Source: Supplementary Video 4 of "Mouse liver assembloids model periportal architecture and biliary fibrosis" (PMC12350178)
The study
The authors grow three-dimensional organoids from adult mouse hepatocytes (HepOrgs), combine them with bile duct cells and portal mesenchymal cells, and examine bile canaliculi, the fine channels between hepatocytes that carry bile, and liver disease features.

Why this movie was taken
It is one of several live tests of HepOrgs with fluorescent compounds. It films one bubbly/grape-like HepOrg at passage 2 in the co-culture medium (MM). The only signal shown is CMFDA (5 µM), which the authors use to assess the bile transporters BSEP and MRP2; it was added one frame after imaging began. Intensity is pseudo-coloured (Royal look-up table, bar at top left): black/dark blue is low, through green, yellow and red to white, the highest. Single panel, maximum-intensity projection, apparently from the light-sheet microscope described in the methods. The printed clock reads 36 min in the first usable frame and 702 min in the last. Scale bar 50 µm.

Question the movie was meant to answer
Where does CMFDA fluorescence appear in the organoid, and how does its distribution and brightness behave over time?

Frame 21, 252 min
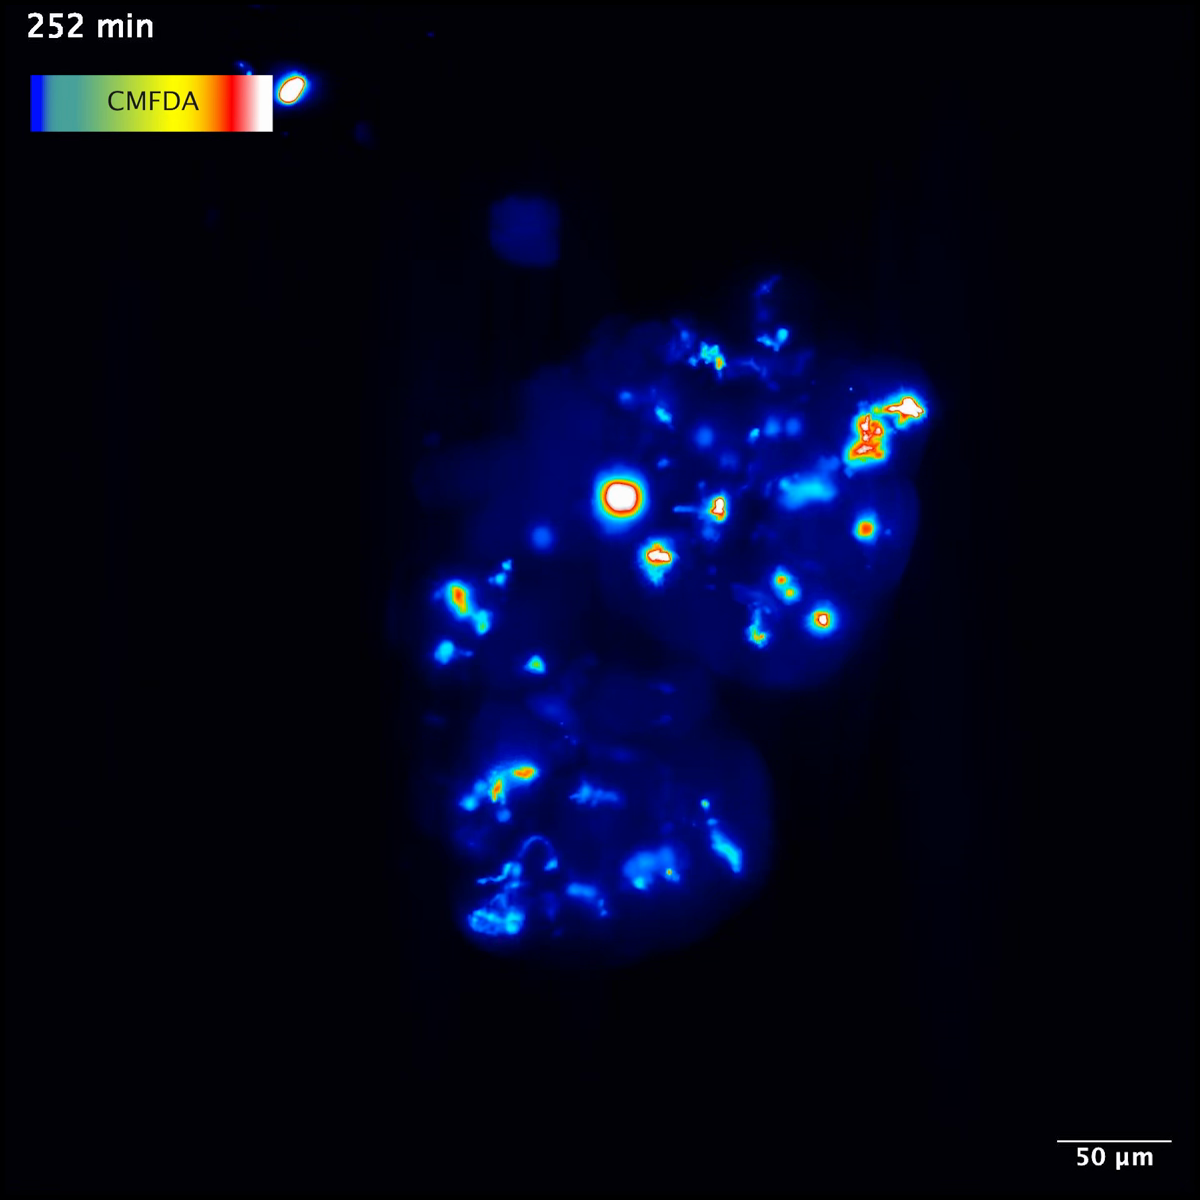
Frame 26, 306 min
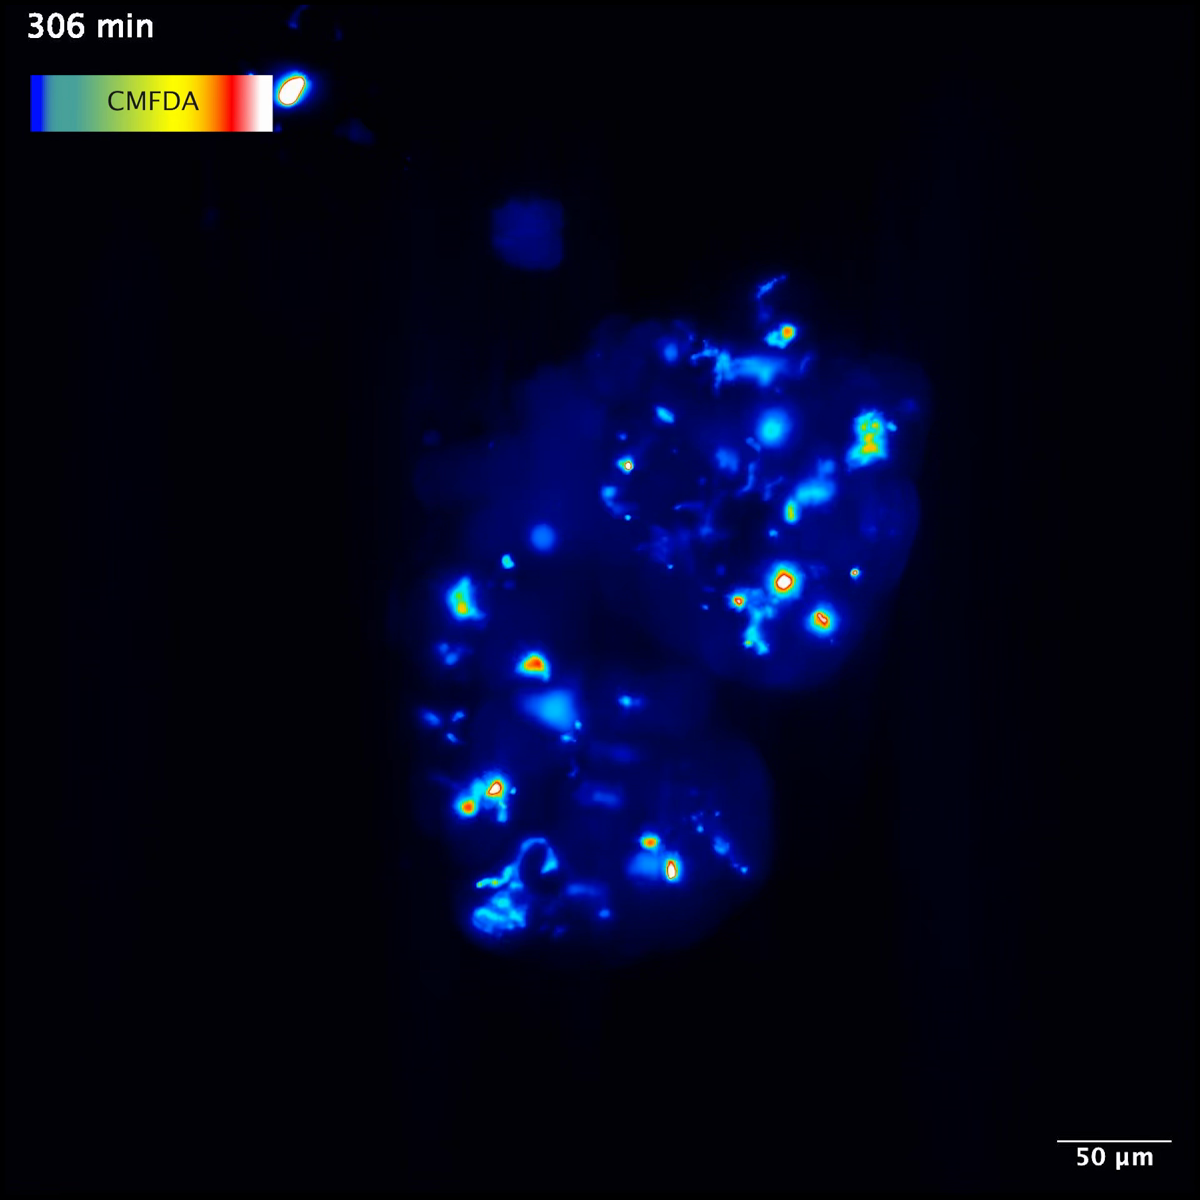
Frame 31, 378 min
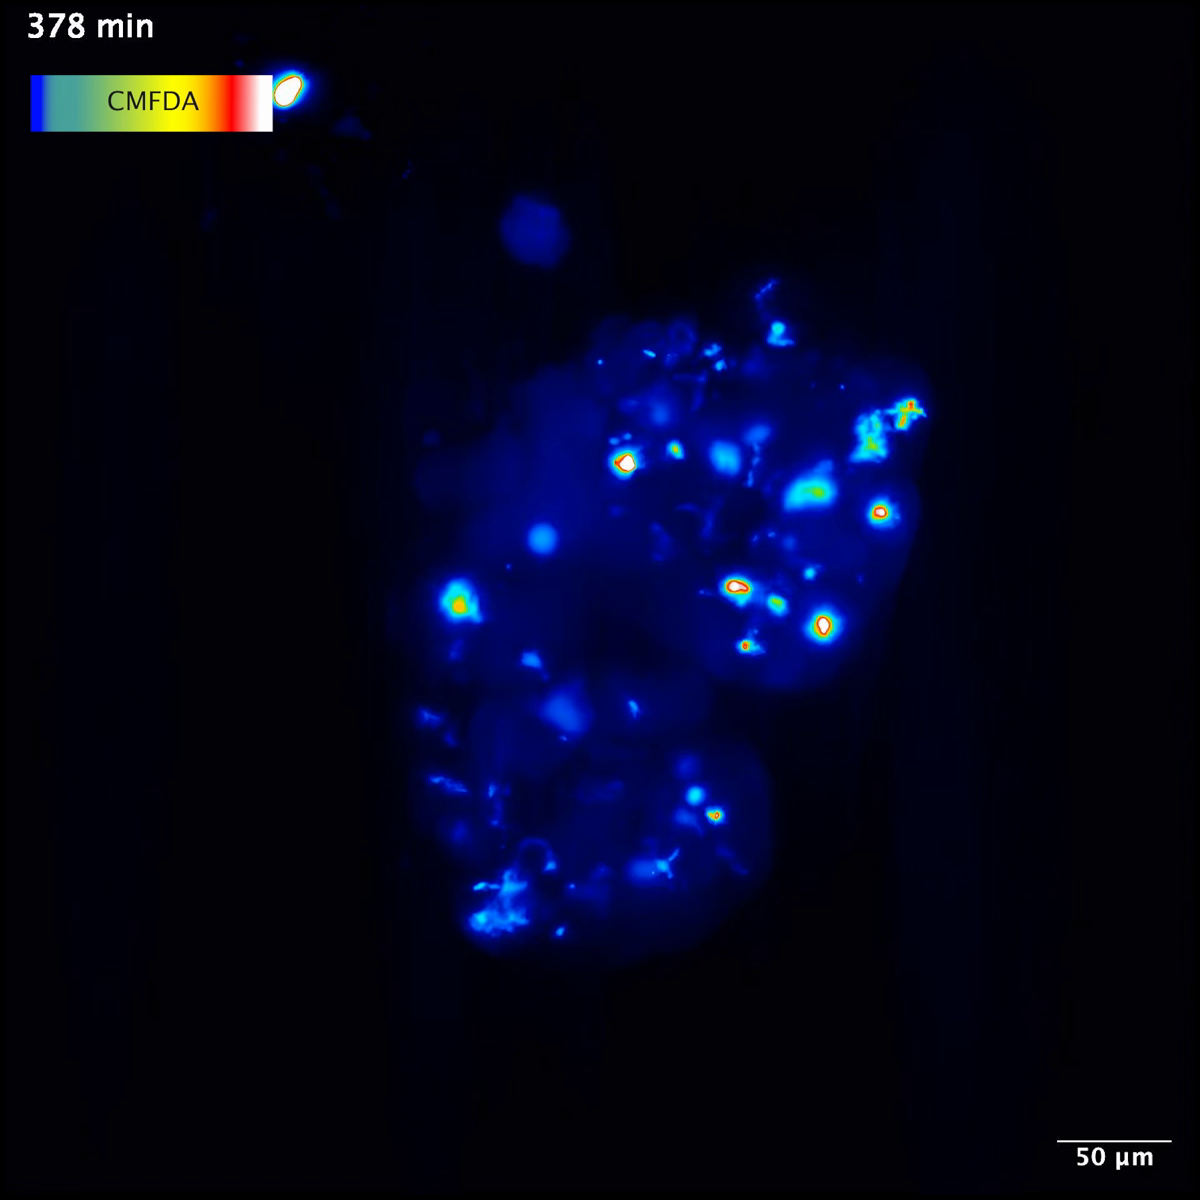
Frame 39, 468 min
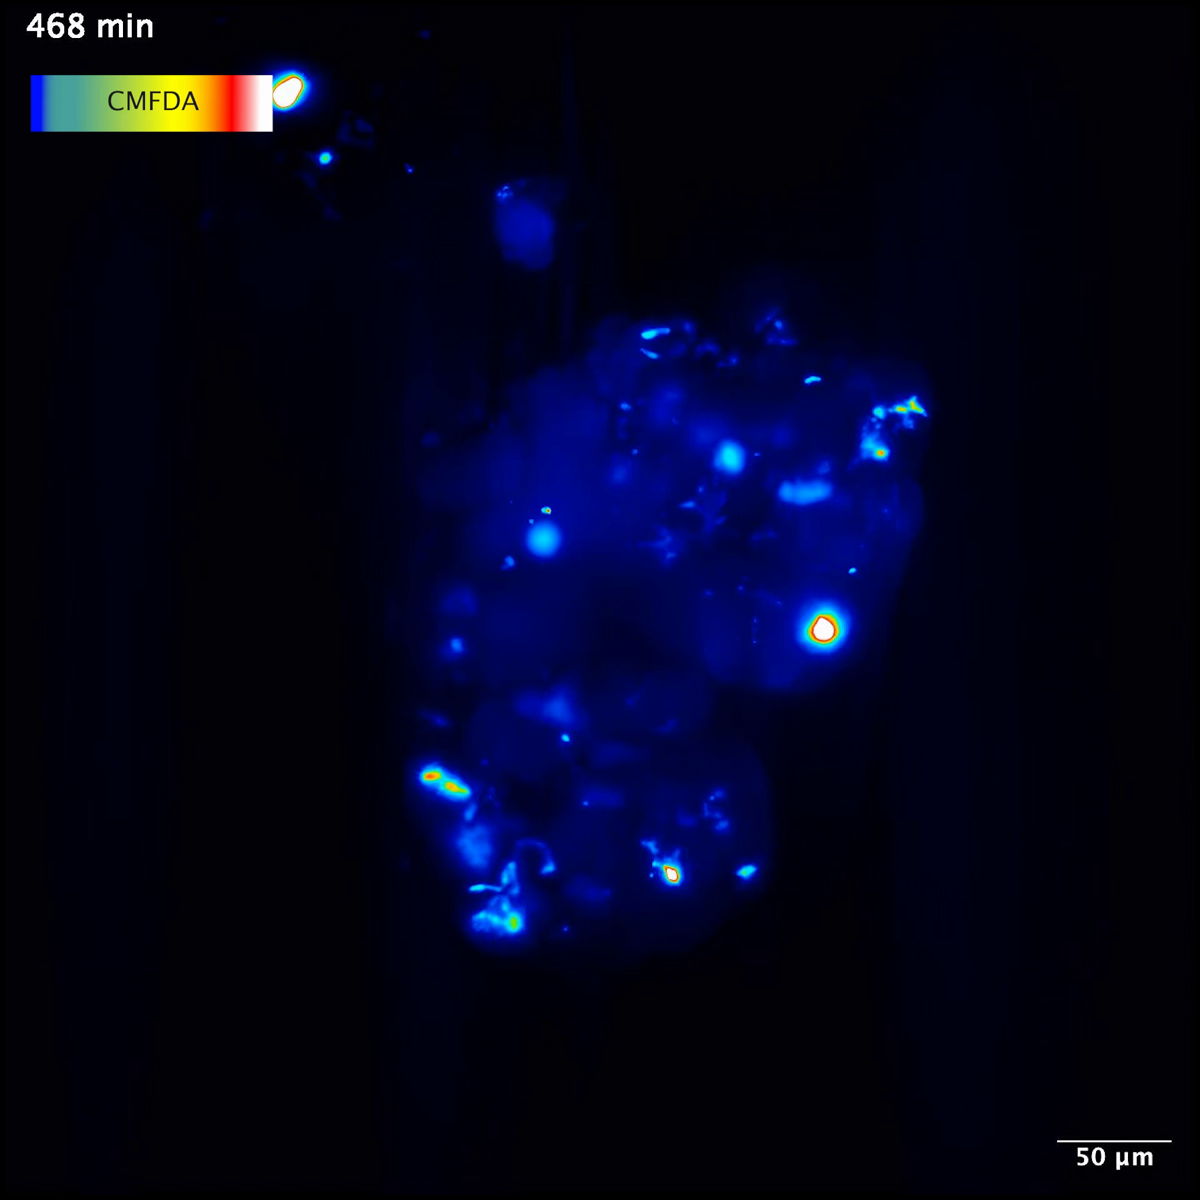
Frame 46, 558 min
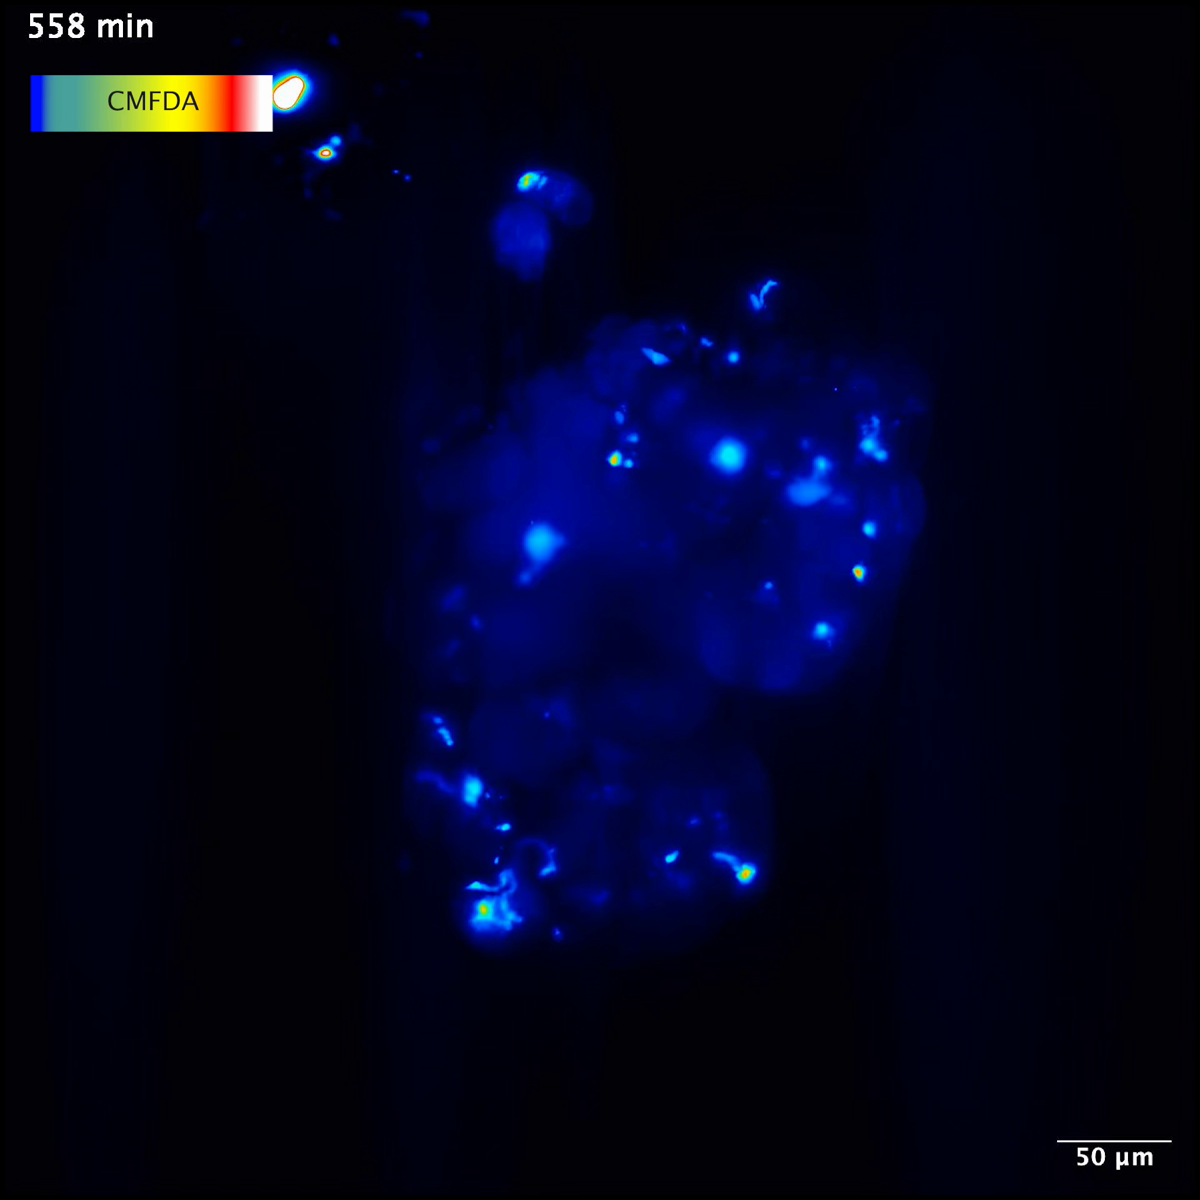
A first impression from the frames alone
Large lumens fill slowly and discharge abruptly from a similar size and a faceted shape. Seen: three fill-and-discharge episodes in two lumens end from saturated cores of about 13, 13 and 12 µm (sizes from the notes). Filling takes roughly 90 min to several hours, and loss takes one or two 18 min intervals. Before two of the drops the core turns from round to squared (270 min) or polygonal (522 min). One lumen then refills at the same place. Inference: this resembles a relaxation oscillator in which secretion dilates a sealed canaliculus until a size, tension or pressure limit triggers contraction or junctional opening. The facets could mark a lumen pressing against several cells. The notes describe each discharge but do not compare a possible shared limit. Three events are few, smaller lumens also discharge, and saturated-core width depends on brightness as well as true size.

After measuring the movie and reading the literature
Bile-filled pockets fill slowly and empty suddenly
In one mouse liver organoid, two round pockets between liver cells brightened and widened with dye over about one and a half to three hours and lost most of it within one or two 18-minute steps (three times in all), but pockets of many sizes empty in this movie, so a shared bursting size is not shown.

The tests that would show a size limit (true volumes, minute-scale sampling, myosin or osmotic perturbation) cannot be run on this movie, and the one test that can be run came out against it.

Hepatocytes pump a fluorescent product of CMFDA into the channels between them. Two pockets in this one organoid swell into wide, saturated spheres. The first widens from 7 to 19 µm between 108 and 270 min and is dim one frame later. The second grows, with small dips, from 7 µm at 360 min to 18 µm at 522 min, empties, refills in the same place to 17 µm by 648 min, and fades over two frames. Drift is at most half a micrometre per step and the cell background is unchanged, so all 3 of 3 losses are local.

The observation needs corrections. Saturated cores before the drops are 10.6, 12.2 and 10.6 µm. Facets precede 2 of 3 losses; before the third the core becomes rounder, and contours below saturation hardly change. One event was missed: the second pocket reached 12 µm at 342 min and shrank to under 7 µm in the next frame, keeping a bright remnant.

Across compact bright pockets, 38 of 151 intervals end in loss of more than half the signal, at widths of 4-19 µm, and the chance does not rise with width. Above 15.3 µm it is 3 of 10. If pockets emptied at random at that rate, three large ones would end this close together about a quarter of the time. The similar sizes therefore need no trigger. Pointing the other way, 0 of 12 intervals at 11-15.3 µm end in a drop, and three events cannot exclude a limit particular to each pocket.

The outlet is unknown. Neighbouring channels brighten at 1 of 3 losses, and over the series the signals are not anti-correlated. No contraction, seal or junction is visible.

None of 3 other movies opened shows such a cycle, but they use other dyes and organoids.

The paper shows stills at 36 and 108 min, before these events, as proof of transport; I found no account of filling and emptying in the parts of the supplements read, though the reviewer-figure pages themselves were not viewed. The behaviour is known: cultured hepatocyte canaliculi repeatedly swell and collapse, and myosin-dependent contractions expel their contents, with a faster rhythm. This is probably a slower example in a 3D organoid; a size or pressure trigger remains untested, at about one in eight to ten.

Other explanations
1. Size, tension or pressure trigger (relaxation oscillator): about 12%. For: the three widest growth episodes (3 of 3) end in a drop; 0 of 12 intervals at 11-15.3 µm do. Against: flat size dependence overall, L2's partial loss at 12.3 µm, L1 passing 18.4 µm without loss while L2 drops at 16.9 µm, no refill of L1. Different lumens may have different limits, which is untestable here.
2. Transfer into neighbouring canaliculi: possible for 1 of 3 full losses. At 648-684 min the ring 20-40 µm from L2 brightens as L2 fades; at 270-288 and 522-540 min it does not. L2 and its left network do not anti-correlate overall: -0.05, and -0.08 from 306 min. Timing alone does not show transfer.
3. Leak to medium or rupture: untested. No rise in the surrounding rings was detected at 2 of 3 losses, but dilution would hide it.
4. Artefact (drift, illumination, focus): under 3%; events are asynchronous and local. Clipping does affect the sizes: core width mixes brightness and width, and blur enlarges the level 0.4 width.
5. Facets as a pre-discharge sign: not supported, 2 of 3, mostly confined to the clipped core edge.

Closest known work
Nearest: PMC4867683 (opened): human HepaRG and primary hepatocytes. Same: canalicular sacs repeatedly open and close, evacuating into tubular canaliculi; myosin/ROCK/MLCK dependent. Differs: 2D, 1-min phase contrast, 20-30 min rhythm, human cells; no size-at-discharge test in the passages read.
PMC4743477 (opened; highlight of Reif 2015, not itself opened): mouse hepatocyte sandwich cultures show repetitive swelling and collapsing of canaliculi for about 30 h after plating. Same species and phenomenon; early 2D culture.
PMC8272035 (passages): gradual repeated constriction and dilation in HepaRG; entacapone-dilated canaliculi lose tight-junction proteins.
PMC9930133 (passages): bulkheads raise the pressure canaliculi can hold; microinjection causes blebbing, ablation causes deflation. Imposed, not spontaneous.
PMC8445475 (search result only): fluid exchange between lumens in embryos.
Left as new: only that two wide pockets in one adult mouse hepatocyte organoid in 3D do this slowly, over about 1.5-3 h.

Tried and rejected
Rigid drift and organoid-wide brightness change as causes. A half-maximum width routine failed and was rerun; on clipped lumens it is not a true width, and the two dim-sphere positions were off target, so those traces were discarded. Anti-correlation of L2 with its left neighbours looked real by eye in frames 53-56 but failed over the series: circular-shift rank 0.36, 22 shifts. The colour bar does not match the image colours at the low end, so levels are ordinal, not linear. Drop rates across movies mix dyes, organoids and intervals and are not a controlled comparison.

